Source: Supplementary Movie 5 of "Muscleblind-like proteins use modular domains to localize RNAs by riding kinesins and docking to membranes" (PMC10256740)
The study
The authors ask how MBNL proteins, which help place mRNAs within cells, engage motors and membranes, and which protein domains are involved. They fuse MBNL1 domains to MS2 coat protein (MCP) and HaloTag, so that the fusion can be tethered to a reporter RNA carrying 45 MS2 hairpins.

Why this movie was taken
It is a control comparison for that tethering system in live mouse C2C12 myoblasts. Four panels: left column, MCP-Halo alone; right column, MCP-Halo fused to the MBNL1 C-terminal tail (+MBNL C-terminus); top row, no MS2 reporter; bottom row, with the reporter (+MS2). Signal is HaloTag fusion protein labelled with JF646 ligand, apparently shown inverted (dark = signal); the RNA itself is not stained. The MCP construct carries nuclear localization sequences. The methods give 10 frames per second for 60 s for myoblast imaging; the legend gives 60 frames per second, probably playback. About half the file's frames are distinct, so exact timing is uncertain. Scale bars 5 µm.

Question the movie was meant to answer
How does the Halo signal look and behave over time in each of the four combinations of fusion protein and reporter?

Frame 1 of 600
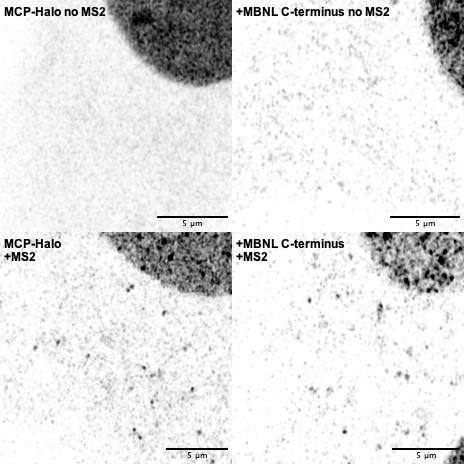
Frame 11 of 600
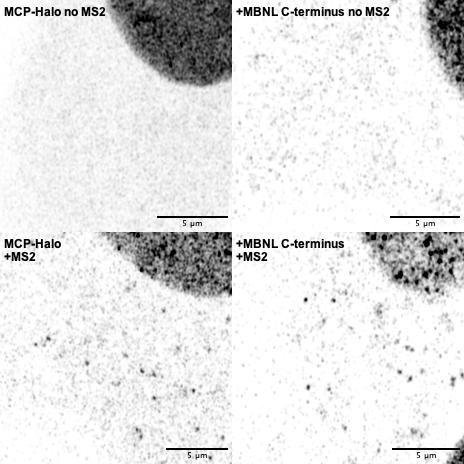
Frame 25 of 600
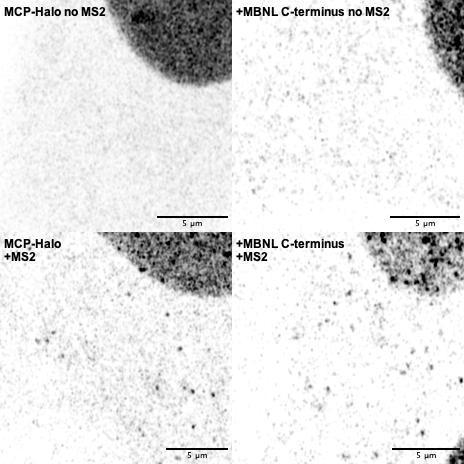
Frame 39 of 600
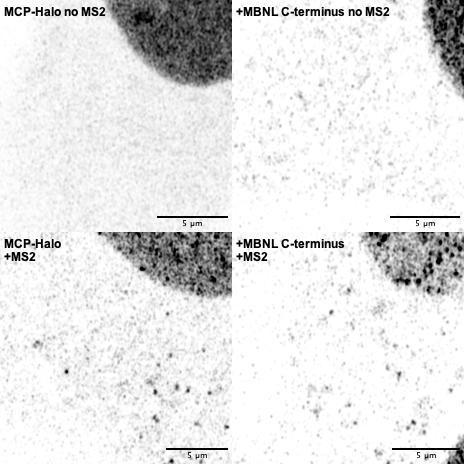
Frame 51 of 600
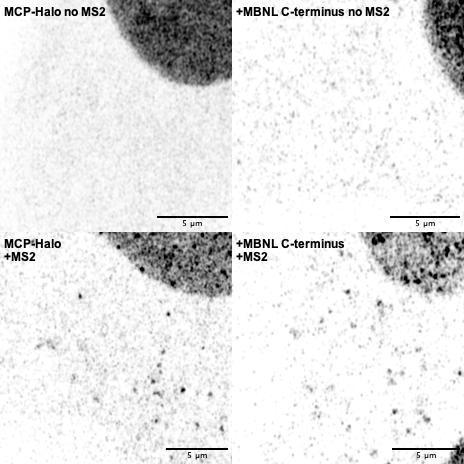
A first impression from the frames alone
A long-lived cloud of fine tail-fusion signal beside the nucleus, different in texture from the RNA puncta. Seen: the cloud begins with a compact bright part (frame 1), loosens, and stays at the same site to the end. It is a narrow column of fine speckle in frames 547 and 581. Its grains are mostly dimmer than the puncta, and looser, fainter clouds recur deeper (for example frames 39, 52, 86). I see no equally persistent cloud in the MCP-Halo reporter cell. Inference: it may not be a cluster of whole reporter RNAs. It could be tail fusion, free or on short or partly coated RNA, concentrated on an organelle such as Golgi, pericentrosomal ER or lysosomes. That would be a membrane-binding readout separate from RNA tethering. RNAs moving fast in a pocket, or ligand trapped in an organelle, could look similar.

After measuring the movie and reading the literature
A persistent smooth patch beside the nucleus
In the one cell shown with the tail-fused protein and its reporter RNA, a two-lobed patch about 3.7 µm long stays beside the nucleus all movie; most of it behaves like a smooth, steady concentration of dim fluorescence rather than a crowd of ordinary moving RNA dots, and what it is cannot be told from this movie.

The tests that would name this structure, an organelle marker, reporter RNA stain, ligand-only cell or z-stack, cannot be run on this movie. One control that exists goes against the reader's idea of a pool independent of RNA: the one tail cell without reporter has no comparable patch (0 of 1), although the test finds the patch when it is pasted there (2 of 2).

The patch itself is real. Beside the nucleus of the one tail-plus-reporter cell lies a two-lobed body about 3.7 by 1.3 µm, present in 12 of 12 time averages. Its lobes are about three times wider than a punctum, drift by at most 0.4 µm, and together emit about 5.6 puncta's worth of light.

The fine, dim grains that the first reader saw are mostly noise. In the lower lobe they do not survive from one frame to the next (correlation 0.07, against 0.53 among puncta) and match the grain of cytoplasm without reporter. Grain brightness therefore says nothing about molecules; the lack of flicker does. Five simulated RNAs of normal brightness confined there would flicker and blur visibly, even diffusing far faster than the paper's granules. A smooth patch with noise comes much closer. A faint steady inner structure remains. The upper lobe is different: it begins with punctum-like peaks and fades, so a granule may have sat there. The supposed fainter clouds deeper in the cell behave as slow puncta.

At twice local background, steady patches occur in 2 of 2 cells with tail and reporter (this one, and the full-length cell of Movie 4), 0 of 1 with tail alone, 0 of 3 with reporter alone, and 0 of 1 with neither. Each construct is one cell with its own display stretch, so neither tail nor reporter is shown to be the cause.

The best reading is many dim labelled molecules on a perinuclear compartment, which would suit the tail's published membrane association. Ligand or degraded Halo in a lysosome would look alike; defocus or a condensate is possible.

The paper does not mention or plot the patch in what I could open; its Supplementary Information PDF was unavailable. Its tracking removes broad background and keeps small spots, so such a patch would probably be lost (inference). Searches found no report of it. The nearest result is the source paper's own membrane anchoring. The worth here is a modest lead, and a caution that single-frame grain is not molecules.

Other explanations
1) Trapped ligand, degraded Halo or far-red autofluorescence in endolysosomes, about 28%. For: 15 min JF646 loading, one isolated object, no ligand-only control. Against: 0 steady patches in 3 tail-less reporter cells and 1 MCP-Halo/no-reporter cell; but these are small crops of one cell each. Not excluded.
2) Defocus from a bright structure out of plane, about 12%. For: broad, smooth, noise-only fluctuation. Against: Airyscan imaging, repeatable internal fine structure. No z-stack.
3) Condensate of tail fusion, perhaps needing reporter RNA, about 12%. For: the MBNL1 tail dimerises through exon 7; MCP fused to a multivalent domain was used for condensates; patches at 2x appear only in the 2 cells with both tail and reporter. Against: loose two-lobed shape; exchange untested.
4) Cluster of ordinary-brightness reporter RNAs, static or moving in a pocket, about 8%. Disfavoured for the lower lobe. The upper lobe early on has punctum-like peaks, so one or a few RNPs may sit there.
5) Codec, display or noise artefact: likely for the grain, not for the patch, which is in 12 of 12 averages and passes at every cutoff from 1.6x to 3x.

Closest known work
PMC10256740 (source, opened) is nearest: same constructs; the tail slows RNPs and shifts MBNL1 and reporter RNA to membrane fractions. Left as new: one live-imaged patch of signal that is not resolved granules, in one cell, identity unknown. PMC13227107 (passages opened): tail exon 7 makes disulphide dimers and restates tail-membrane anchoring; no such patch in the passages read. PMC7968931 (passages opened): TIS11B networks entwined with ER, and MCP fused to a multivalent domain in condensates; a different protein, overexpressed, mesh-like. PMC6913125 (search abstract only): free coat protein gives constant background in MS2 imaging, not a local patch. PMC3280339 (search abstract only): a HaloTag fusion accumulates in lysosomes after dye labelling, supporting rival 1; other cells and protein.

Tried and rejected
Repeated or spliced frames: none. Tail effect from patch counts: at 1.6x, tail/no-reporter had 7-8 steady sites and MCP-Halo cells 0, but at 2x it had 0 of 1, and lowering the MCP-Halo/no-reporter panel to similar white clipping created 1 site at 2.1x, so the weak patches are not claimed. Time-averaged unevenness (CV 0.25 versus 0.08-0.10) is confounded in the same way. Deeper clouds: rejected as slow puncta. Against the 'smooth' reading: upper lobe lag-1 correlation 0.19 and punctum-like peaks early, real lower-lobe lag-1 0.07 where a static simulation gives ~0.00, and repeatable fine structure. The pasted-patch control missed 1 of 7 at the 0.3 correlation cutoff. Its scan in Movie 4 changed with pixel scale: 2 sites in a check, 3 in a check. First Movie 4 run failed for memory. Eight literature searches found no report of this patch.

